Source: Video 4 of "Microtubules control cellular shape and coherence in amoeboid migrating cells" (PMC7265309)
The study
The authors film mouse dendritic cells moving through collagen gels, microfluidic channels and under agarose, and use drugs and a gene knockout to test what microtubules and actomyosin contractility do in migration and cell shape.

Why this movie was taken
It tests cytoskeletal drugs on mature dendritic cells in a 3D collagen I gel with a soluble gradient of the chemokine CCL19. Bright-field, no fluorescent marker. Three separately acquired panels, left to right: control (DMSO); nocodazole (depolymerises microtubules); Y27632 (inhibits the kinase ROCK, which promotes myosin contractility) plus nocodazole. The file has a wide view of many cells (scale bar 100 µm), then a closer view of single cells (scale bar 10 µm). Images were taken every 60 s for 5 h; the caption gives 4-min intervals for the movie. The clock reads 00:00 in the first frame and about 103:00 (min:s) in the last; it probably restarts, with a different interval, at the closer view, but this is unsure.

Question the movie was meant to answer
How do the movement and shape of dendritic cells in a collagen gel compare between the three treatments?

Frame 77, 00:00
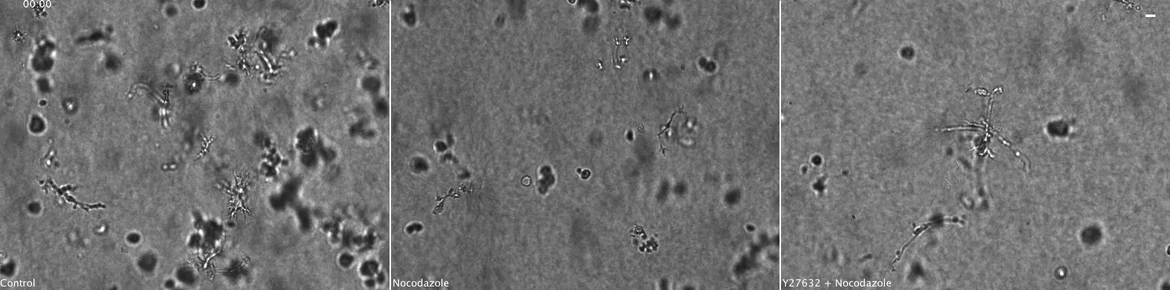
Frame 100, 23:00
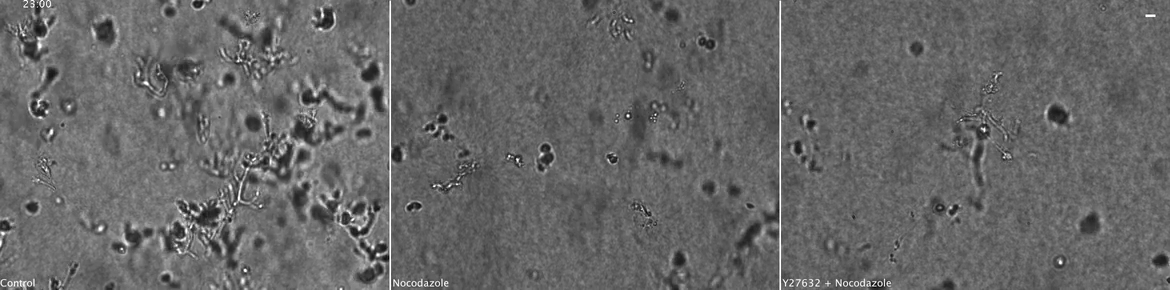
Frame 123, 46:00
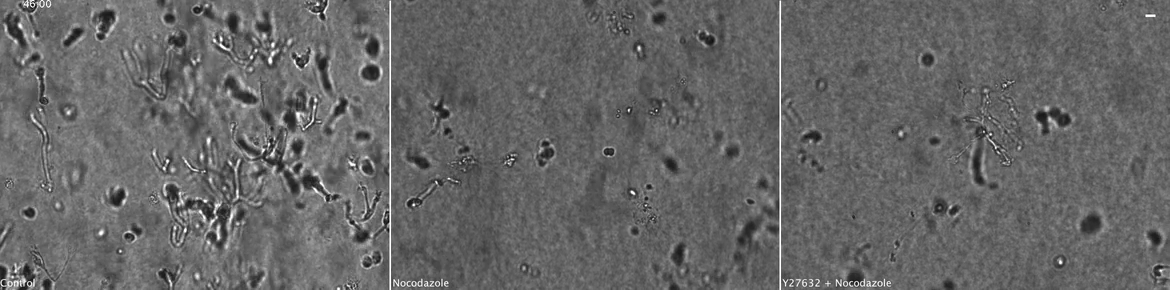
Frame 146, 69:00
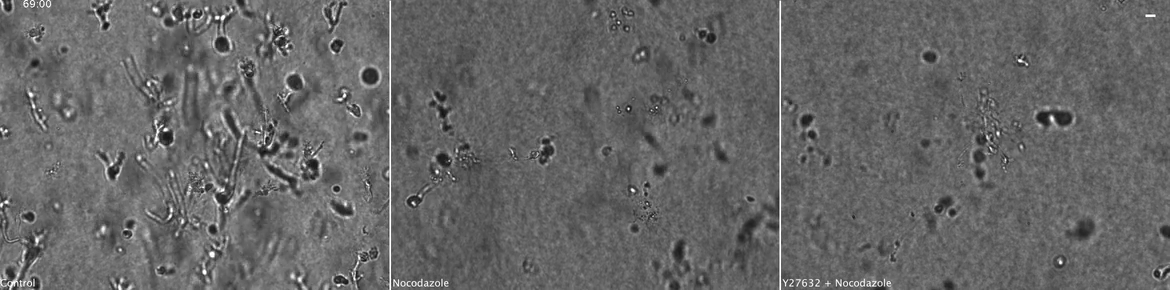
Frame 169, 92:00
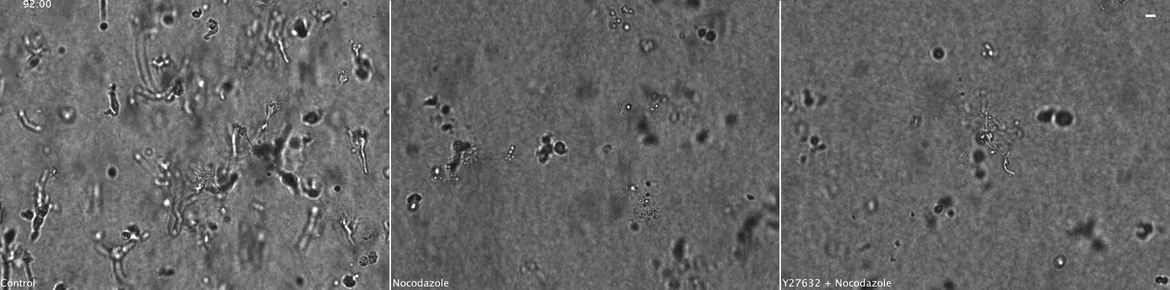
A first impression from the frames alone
Branched nocodazole-treated cells seem to turn into still clusters or rows of small round bodies within the same half hour, while compact neighbours stay whole. Seen: the notes follow one break-up, but it does not look isolated. At 00:00-10:00 several sharp cells have forked or thin arms. By about 26:00-36:00 most of these sites hold granule clusters, and one holds a straight row of beads. These then keep their pattern to 103:00. Compact, mostly out-of-focus bodies keep one outline, and the one cell that later runs is compact. Inference: extended shape may decide fate once microtubules are gone. Long arms would come apart, while a cell that rounds first survives. Rough synchrony suggests a common trigger such as drug action or the start of imaging. Established: dying monocytes can make beaded protrusions that break into bodies, so apoptosis is a real alternative to mechanical tearing.

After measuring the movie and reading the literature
Branched immune cells break up without microtubules
With their microtubules dissolved, six of seven followed sites of dendritic cells in a collagen gel stretched out and broke, leaving still beads, as the authors already showed for one of these sites; but the breaks were spread over about 70 minutes, and two of the six sites had started compact.

When microtubules are dissolved, a dendritic cell in collagen can pull itself apart. The first reader saw this at several sites, and proposed that branched cells break together while compact cells survive.

The break-up is real. The panel drifts about 30 pixels, so I registered it and followed seven sites. Six break visibly; the seventh is granular from the first minutes. The Y-shaped cell loses an arm at 4-8 min. Its dark neighbour is fixed beads by 12 min. The threaded cell becomes round bodies at 14-31 min, and the mid-field cell a still row of beads from about 30 min. Two more sites part only at 64-72 min. Three branched control cells did not break into still beads in 50 min; that is few, and one later shrank to an unclear shape.

The added rules fail. Four of six breaks fall within the half hour and two do not, although some come in pairs. Two of six sites started compact: the dark neighbour, and a small round body that was unchanged for 19 min, then branched and broke. A branched cell lasted over an hour. The three bodies that stayed whole never moved or branched by themselves, so they say little about protection. All six breaks came from an extended state, but extended spells without a break were not counted. The authors draw the dark neighbour as part of the Y-shaped cell; the joining arm is too faint here to decide, and then the count is five of six.

The source paper has the core. It states that nocodazole-treated cells in collagen frequently lose coherence and fragment, citing this movie, and Fig. S2 c outlines the right-hand site with arrowheads on the breaks. It attributes rupture to competing protrusions. Its other movies fit, with one cell per condition: rupture in branched channels, none seen in straight ones.

Cause is untested here. The double-drug cell I followed also leaves beads, so strong contraction is not the only route. Gel settling may have helped the earliest breaks. Primary apoptosis stays possible: dying monocytic cells make beaded arms and no death marker was used. But three sites extend actively until they part, so I favour mechanical loss of coherence, perhaps followed by death, as reported in Dock8-deficient dendritic cells.

One hand-picked field cannot show what sets a cell's risk. Interest is low.

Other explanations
1. Apoptosis with beaded protrusions as the primary event (about 15%, undecided). For: round still beads resemble PMC4490561; no viability marker. Against: A, F and G extend and retract up to separation, without a clear blebbing phase (there, blebbing began about 90 min after UV in THP-1 cells). Death after rupture fits the main explanation.
2. Focus change or drift making intact cells look beaded (about 5% as a full account). For: real drift and changing ring contrast early. Against: after registration arms can be followed into beads, which stay fixed, for C-F over an hour.
3. Gel settling pulling cells apart. For: drift is fastest at t0-8, when C and D break. Against: E, F, A and G break later; the double panel shifts about 10 px in a single frame yet its cell beads over t3-12. Not excluded for C and D.
4. Shared trigger such as drug onset. Methods passages read do not say when nocodazole entered the collagen; gels set for 1 h before the CCL19 overlay. Breaks range from about t4 to t72. Partly for it: C and D break close together, and A and G both part at about t64-72. With six sites these pairings cannot be told from chance.
5. Authors' choice of an active crop: likely; prevents rate estimates.

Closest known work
Nearest: PMC7265309 (opened, source): same cells, drug, gel and even the same site, with an explanation. Left over: fate against starting or momentary shape, and break-up times.
PMC12307229 (opened passages): Dock8-/- dendritic cells in collagen form several protrusions, often fragment and then die; pieces, especially front ones, were often motile. It scores fragmentation and death; differs in being a knockout.
PMC13314484 (opened passages; review): DOCK8-deficient T cells elongate and undergo caspase-independent 'cytothripsis'. Different cell and cause.
PMC4490561 (opened passages): dying monocytic cells form beads on a string; similar look, known death stimulus and earlier blebbing.
PMC2808253 (abstract opening only): nocodazole-treated T cells lose polarity and bleb; the text seen does not describe fragmentation.

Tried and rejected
Fixed-position reading of sites: rejected because of the 30-px drift. Image correlation as a break-up detector: dates stillness, but passing cells disturb it (B at about t78; background window bg1 fell to about 0.5-0.7 at t10-20), so dates also rest on montages. Counting bead clusters over the whole control panel: not reliable because of crowding; replaced by three followable cells. C-D link: inconclusive. Rule that compact cells stay whole: rejected. My first account of G as surviving was corrected: it breaks at t64-68. JCB Spotlight PMC7265325 not readable.

